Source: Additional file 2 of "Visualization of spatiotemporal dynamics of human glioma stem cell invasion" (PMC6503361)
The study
The authors implant human glioblastoma cells into the brains of nude mice and follow where the cells go, using time-lapse imaging of living brain slices and 3D imaging of cleared brains. They compare a patient-derived glioma stem cell line, hG008, with the established glioblastoma line U87.

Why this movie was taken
It shows the comparison line, U87, in the striatum. The U87 cells carry a Venus fluorescent protein and firefly luciferase fusion (green), so green marks the implanted human cells; the mouse tissue around them is unlabelled and dark. Seven days after implantation the brain was cut into 200 µm slices, which were kept in culture and imaged on a confocal microscope every 20 min. Single panel. The caption says the first 48 h of culture; the printed clock runs from 0 to 1 day 14 h 20 min in the usable frames. The scale bar has no printed length; the matching figure gives 100 µm, but whether this applies to the movie is not stated.

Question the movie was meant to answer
How do implanted U87 cells behave in striatum tissue over time, both as a group and as individual cells?

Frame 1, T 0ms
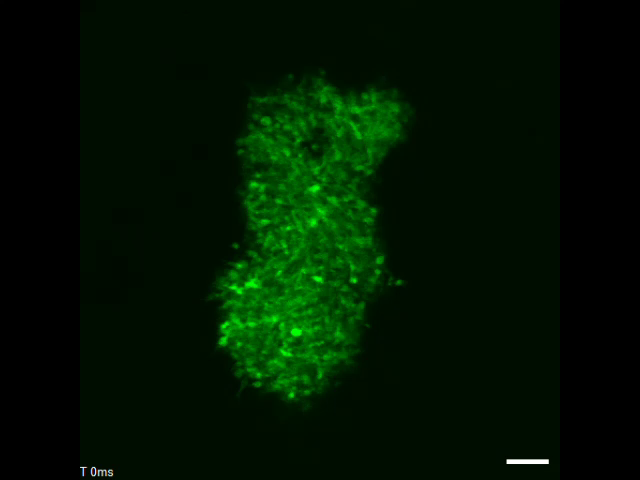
A week after implantation, the U87 cells have built a single compact graft in the mouse striatum, with nearly all the Venus-labelled human cells packed together and a sharp border against the unlabelled host tissue. That host tissue, invisible here, is known to contain neurons, glia, vessels and myelinated fibre bundles, and a glioma cell must squeeze between these to invade. Glioma cells generally do so by extending a leading process, gripping matrix or host surfaces through adhesion receptors, and pulling the nucleus forward with actomyosin. Whether they leave depends on how that traction compares with their adhesion to one another; in other work U87 usually grows as a bulky, well-bordered mass. Imaging the living slice tests whether these cells disperse, or move and divide while staying together.

Inside the mass, many cells are elongated and lie in locally aligned streams, suggesting they are polarised, though one frame cannot show movement. Scattered rounder, brighter cells could be dividing, dying or simply expressing more Venus. A small gap near one end lacks labelled cells, perhaps enclosing host tissue, a vessel or dead cells. At the margin, a few cells extend short processes and only one or two small groups sit just outside, so escape has so far been slight.

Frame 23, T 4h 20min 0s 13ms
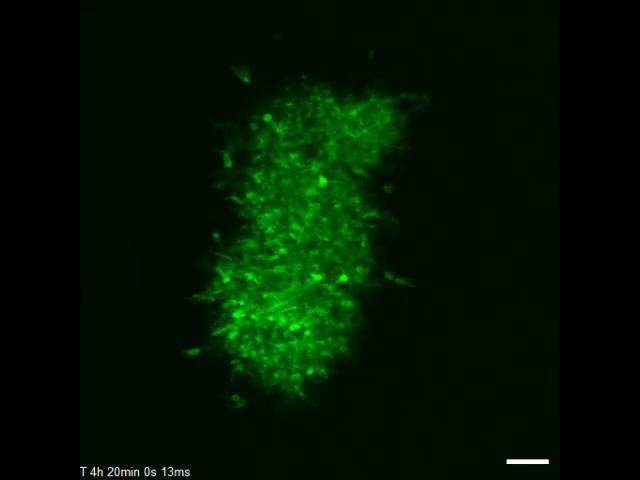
The graft has begun shedding cells at its margin, although most U87 cells still hold together. For about the first hour its border barely changes; by 2 h separate cells appear beyond several sides, and by 4 h 20 min more of them lie outside and the rim bristles with outward-pointing processes. One cell at the lower left flank reaches out from the rim and then lies clear of it, so at least some escape is real migration; others may have entered the focal plane from another depth. The pair already outside stretches into a short outward file but advances little, suggesting that extending a process and moving the cell body are separable steps.

Local traction at the edge probably now overcomes cell–cell adhesion, perhaps helped by injury signals or softening after slicing. Inside, the gap shrinks by about half as labelled cells occupy its edges, through rearrangement or a focus shift, but it does not close. One bright round cell becomes lobed from about 2 h 20 min, then rounds again into a single body by 4 h, so this is not a division.

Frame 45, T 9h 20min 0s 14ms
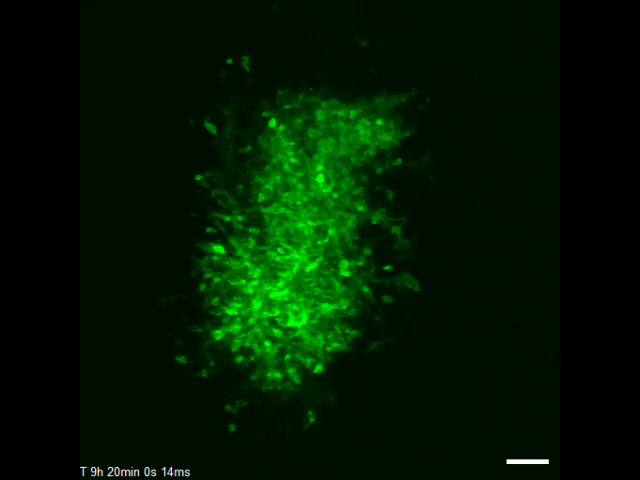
The graft is changing from a sharply bordered mass into a dense core with a loosening fringe, as more U87 cells at its edge migrate outward. Along the middle of the left flank, the cells separate into outward-pointing spindles, while others appear singly around most of the margin. This gradual, many-sided loosening suggests that edge cells are weakening their contacts individually, probably as traction on host matrix outweighs adhesion to neighbours; no single track dominates.

Individual paths differ. A cell detached from the upper left flank moves stepwise, partly along the graft's border, covering roughly 80 µm in 5 h if the bar is 100 µm. Another leaves the lower tip as a spindle by about 6 h, rests as a compact body just outside from 7 h to nearly 9 h, then moves on, so travel already comes in bouts. The outlying group on the right spreads into a broad body but gains little ground, so protrusion still outpaces body movement there. Above the graft, a lobed group that already holds a larger and a smaller body at 6 h 40 min gives off a further small body from 8 h 20 min; separation of overlapping cells fits this better than division, though neither is excluded. The bright round cell in the core persists for hours, too long for ordinary mitosis.

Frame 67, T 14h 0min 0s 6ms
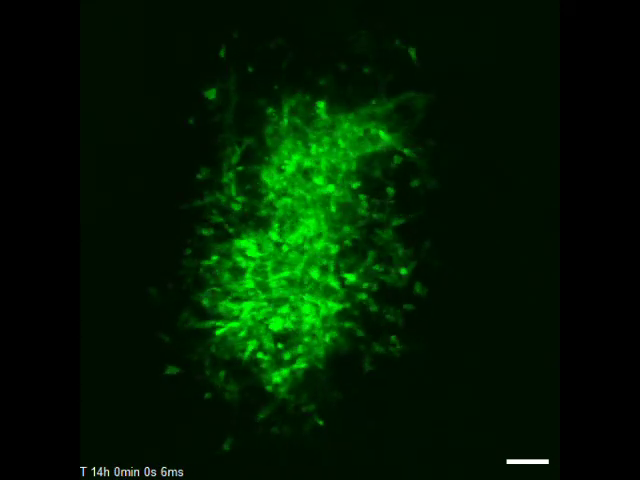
The graft keeps dispersing, and its right flank now comes apart: U87 cells that lined a fairly solid edge spread into a broad zone of separate spindles and compact bodies, while the waist of the core narrows by about a fifth. Spread over so much of the margin, this looks more like many individual escapes than a collective strand.

Single cells show the cycle behind it. The outlier off the upper left flank stretches, moves about 80 µm farther up (if the bar is 100 µm), then shortens into a compact body, as expected when actomyosin pulls the rear toward an anchored front. The broad outlying body on the right branches by 10 h 40 min, then gives way to smaller bodies with little net advance, so protrusion there remains exploratory.

Travel is not always outward. Spindles on the middle left flank bunch into a cluster nearer the core after about 12 h, perhaps retracting where grip fails. Above them, cells line up parallel to the border, probably along a host vessel or fibre bundle.

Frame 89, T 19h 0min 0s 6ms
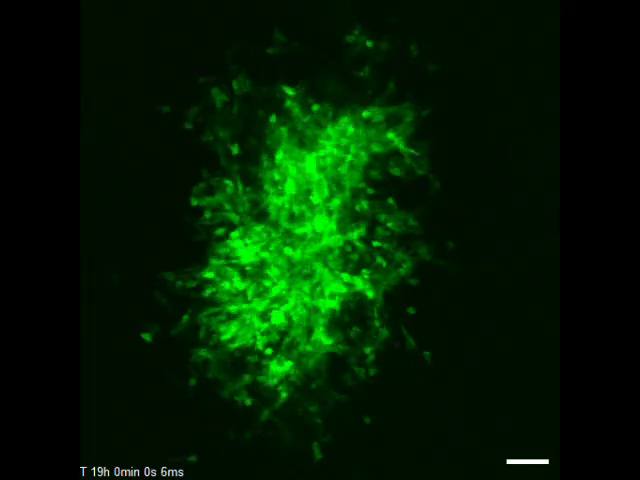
The U87 cells keep dispersing while the core thickens again: its waist is narrowest near 15–17 h, then broadens by 19 h, and Venus signal over the whole field rises by about a fifth. More labelled cells have entered the imaged plane, by regrouping, arrival from other depths or proliferation; this plane cannot say which.

Escaped cells alternate moving and resting. Below the graft, one is rounded and bright at 15 h, stretches from about 16 h 20 min and travels outward about 85 µm by 19 h (if the bar is 100 µm). A dimmer body parts from it at 17 h 20 min, but a similar dim neighbour lay beside it earlier, so division is not clear. Off the lower left flank, another covers roughly 40 µm between 16 h 40 min and 18 h, then holds still. The outlier off the upper left flank now hardly moves. Such pauses probably reflect cells re-establishing polarity or probing for a passable gap.

From the lower tip, slender cells build a straight strand reaching about 200 µm outward to the lower left by 17 h 40 min, which is breaking up by 18 h 40 min. On the upper left, the file parallel to the border loosens into a wider patch of differently oriented cells, weakening the idea of a single guiding vessel or fibre bundle there.

Cells in the upper core form parallel streams by about 17–18 h, which blur into brighter clumps by 19 h, suggesting neighbours slide past one another, although focus drift may contribute.

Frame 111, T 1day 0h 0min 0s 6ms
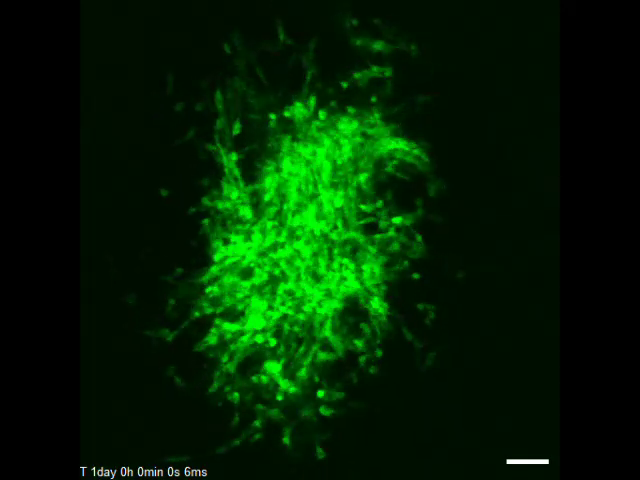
The U87 cells continue to invade, but increasingly in aligned groups, while the core broadens and brightens. On the upper left, the disordered patch reorganises from about 20 h 40 min into a file of slender cells running up from the flank, about 250 µm long by 24 h (if the bar is 100 µm). Its return and persistence revive the guiding-structure idea that the last note weakened; a vessel, fibre bundle or trail left by earlier cells could each steer them. From about 21 h 20 min, another thin strand extends from the lower tip along the same line as the one that broke up earlier, so that route too is being used again.

Beyond the upper right, compact outliers stretch into spindles lying across the outward direction, so cells do not simply point away from the graft. Nearby, core cells curve around a persistent unlabelled gap, probably deflected by host tissue they cannot readily enter.

The spindle below the graft that travelled earlier hardly advances in 5 h, again separating elongation from travel. The core's waist and lower right flank fill with labelled cells, and total Venus signal gains about another fifth. Single cells outside do not brighten in step, so a general rise in expression or detection is unlikely; regrouping, proliferation and focus drift remain possible. No division is clear.

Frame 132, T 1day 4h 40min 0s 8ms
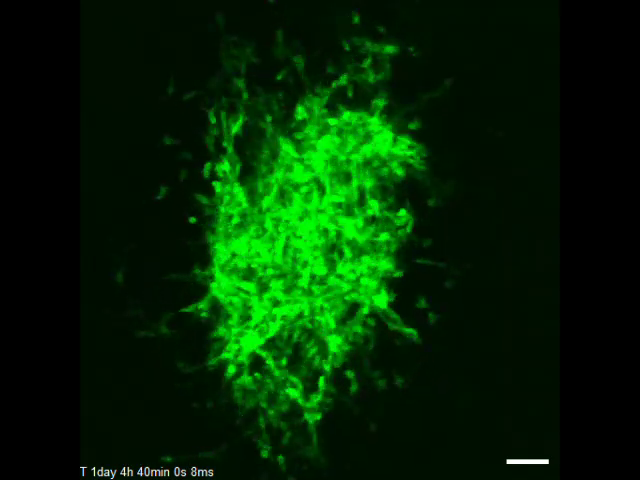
The U87 cells keep exchanging between core and fringe, so their files and gaps change shape continually while the core goes on broadening. The unlabelled pocket in the lower right core holds until about 27 h, then largely fills as cells from its rim span it, although focus drift may contribute. Beside it, the flank sends out a short strand from about 26 h, which still points outward at 28 h 40 min, about 120 µm long if the bar is 100 µm. Several cells probably use one opened path.

The upper left file breaks into shorter, separate cells and clumps, but its slender members still point the same way, so any host guidance there is loose rather than lost; the lower-tip strand largely disperses. Conversely, cells now bridge from the core's top toward the upper right outliers, and cells at the lower tip join into branched chains, probably by gripping neighbours.

The stream curving around the right-hand gap also breaks up, so my obstacle explanation looks weaker, though few labelled cells enter that gap. No division is clear.

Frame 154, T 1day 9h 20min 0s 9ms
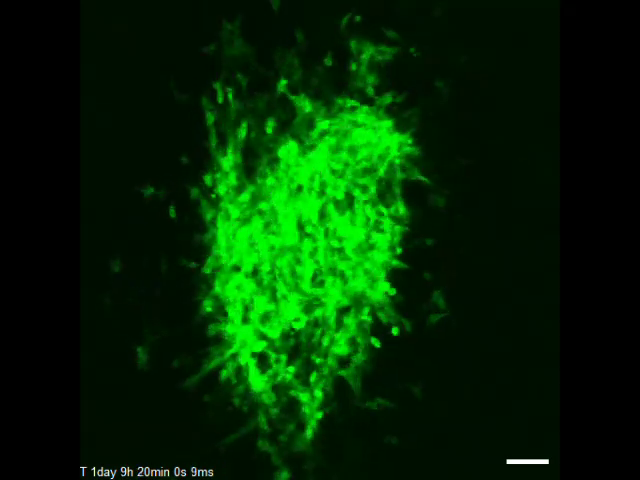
The U87 cells now spend as much effort regrouping as leaving, and the core margin tightens in places. Along the lower left flank, outward-pointing spindles withdraw by about 31 h, although a fainter long process reaches outward farther down from about 32 h. The lower right strand shortens and breaks up after about 30 h, and two compact cells sit just off that flank by 33 h 20 min. My idea of a shared opened path therefore looks weaker; failed adhesion at the front or lost cell–cell contact could explain its collapse.

Two other cells show the steps of escape. Left of the core, a compact outlier puts out an outward process at 29 h, its body follows, and it is compact again by about 31 h 40 min, having moved about 50 µm (if the bar is 100 µm); this is the expected cycle of protrusion, traction and rear retraction. Off the upper right, a slender cell reaching about 175 µm out stays linked to the graft by a thin process until about 31 h 20 min, then lies free and shortens.

On the upper left, slender cells still line up along the earlier direction, which favours lasting but loose host guidance there.

Inside, cells briefly ring a small gap around 31 h, then open it, suggesting continual neighbour exchange. No division is clear.

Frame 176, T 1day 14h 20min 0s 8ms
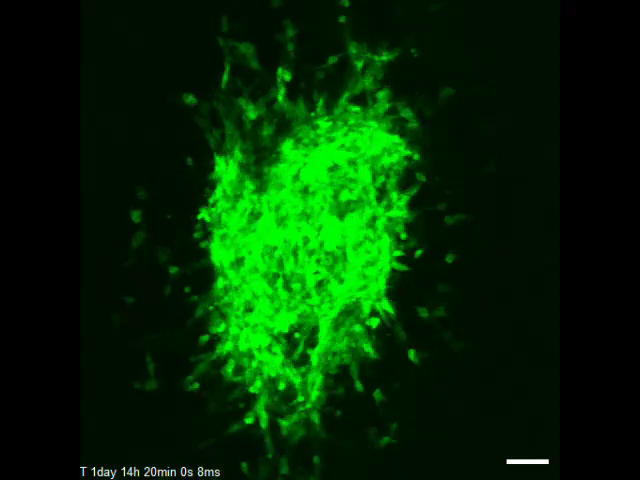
The U87 cells loosen the graft's fringe again, while the dense core stays as broad as before: by 38 h 20 min the right side carries more separate, mostly compact cells. On the lower right, a spindle reaching outward at 36 h gives way within 40 min to a compact cell near the same site, probably by shortening as the rear retracts.

Left of the core, an irregular, changeable outlier travels roughly 80 µm by about 36 h (if the bar is 100 µm), largely along the border and mostly before 35 h 20 min, then nearly stops, another move-and-rest cycle. The neighbouring outlier, which moved outward earlier, rounds up at about 34 h, then shifts and leaves faint fragments behind from 36 h; by 37 h a body near it merges with the rim. It may have returned to the graft or broken up, and these frames cannot tell which.

The upper left file dissolves into branched, differently oriented cells, so any guidance there is again weak, whereas cells still bridge the core to the upper right outliers.

In the lower core, cells align along a cleft edge and a ringed gap fills after 36 h 40 min, though focus may contribute. Venus signal there is now close to the display limit, which hides single cells. No division is clear; over 38 h, motility and changing contacts visibly dominate, with core and fringe coexisting.

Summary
U87 glioma cells live in a balance between holding on to each other and pulling on host tissue. In other work, U87 cells confined to narrow adhesive tracks move by actomyosin contraction, cycling between protrusion and retraction (PMC3972233). Here, at 0 h, nearly all Venus-labelled cells formed one sharply bordered graft. By 4 h 20 min a few lay outside, and by 9 h 20 min the margin had become a loose fringe on most sides, the right flank following by 14 h. As cells left, the waist of the core narrowed from about 300 to roughly 170–200 µm at 15–17 h (if the bar is 100 µm). It then filled again, regaining its first width by about 19–24 h and reaching about 460 µm by the end. By 19 h single cells were clearly alternating travel and rest, one covering about 85 µm in 4 h. Strands and files formed and broke up, some edge cells withdrew by 31 h, and the fringe on the right loosened again by 38 h 20 min. Total Venus signal roughly tripled. Motility and changing contacts were visible throughout; no division was clear.

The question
As a group, U87 cells keep a dense core that first thins and then broadens, while shedding a fringe in many directions, mostly staying within roughly 250 µm of the original border (if the bar is 100 µm). Compare 0 h, 15 h and 38 h 20 min. Individually, they stretch, shorten, travel in bouts, pause, move along the border and sometimes withdraw; the frames from 9 to 19 h and 29 to 38 h show this best. The movie answers the group question clearly, but the individual one only partly: crowded core cells cannot be followed, a single plane hides movement in depth, and some cells may leave the field. It cannot show how U87 differs from hG008.

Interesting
Elongation is needed more often than it succeeds. Some spindles hardly advance for hours, whereas an outlier that looks compact in most frames briefly put out a process at 29 h and then moved about 50 µm. Travel may therefore depend on whether the front grips, not on how long the cell is. I am moderately confident; fast 3D tracking with myosin II or integrin inhibition would test it.

Slender cells lined up on the upper left near 14 h and again from about 21 to 33 h, and a strand from the lower tip used the same line at 15–18 h and from 21 h. A vessel, fibre bundle or trail left by earlier cells might guide them loosely. In mouse brain slices, U251 glioma cells followed vessels rather than white matter tracts, though 44% invaded away from vessels (PMC6818150). Confidence is low because the host is invisible; labelling vessels and myelin in the same slice, then comparing tracks with them, would test it.

Venus signal within the original outline rises at least twofold even as cells leave, while the brightness of single cells outside stays about level. That argues against a general rise in detection or in expression per cell, and favours more labelled cells in the plane: proliferation, compaction, thinning of the cultured slice or focus drift. I am confident of the rise, not its cause; a nuclear marker with EdU labelling and full z-stacks would separate these.

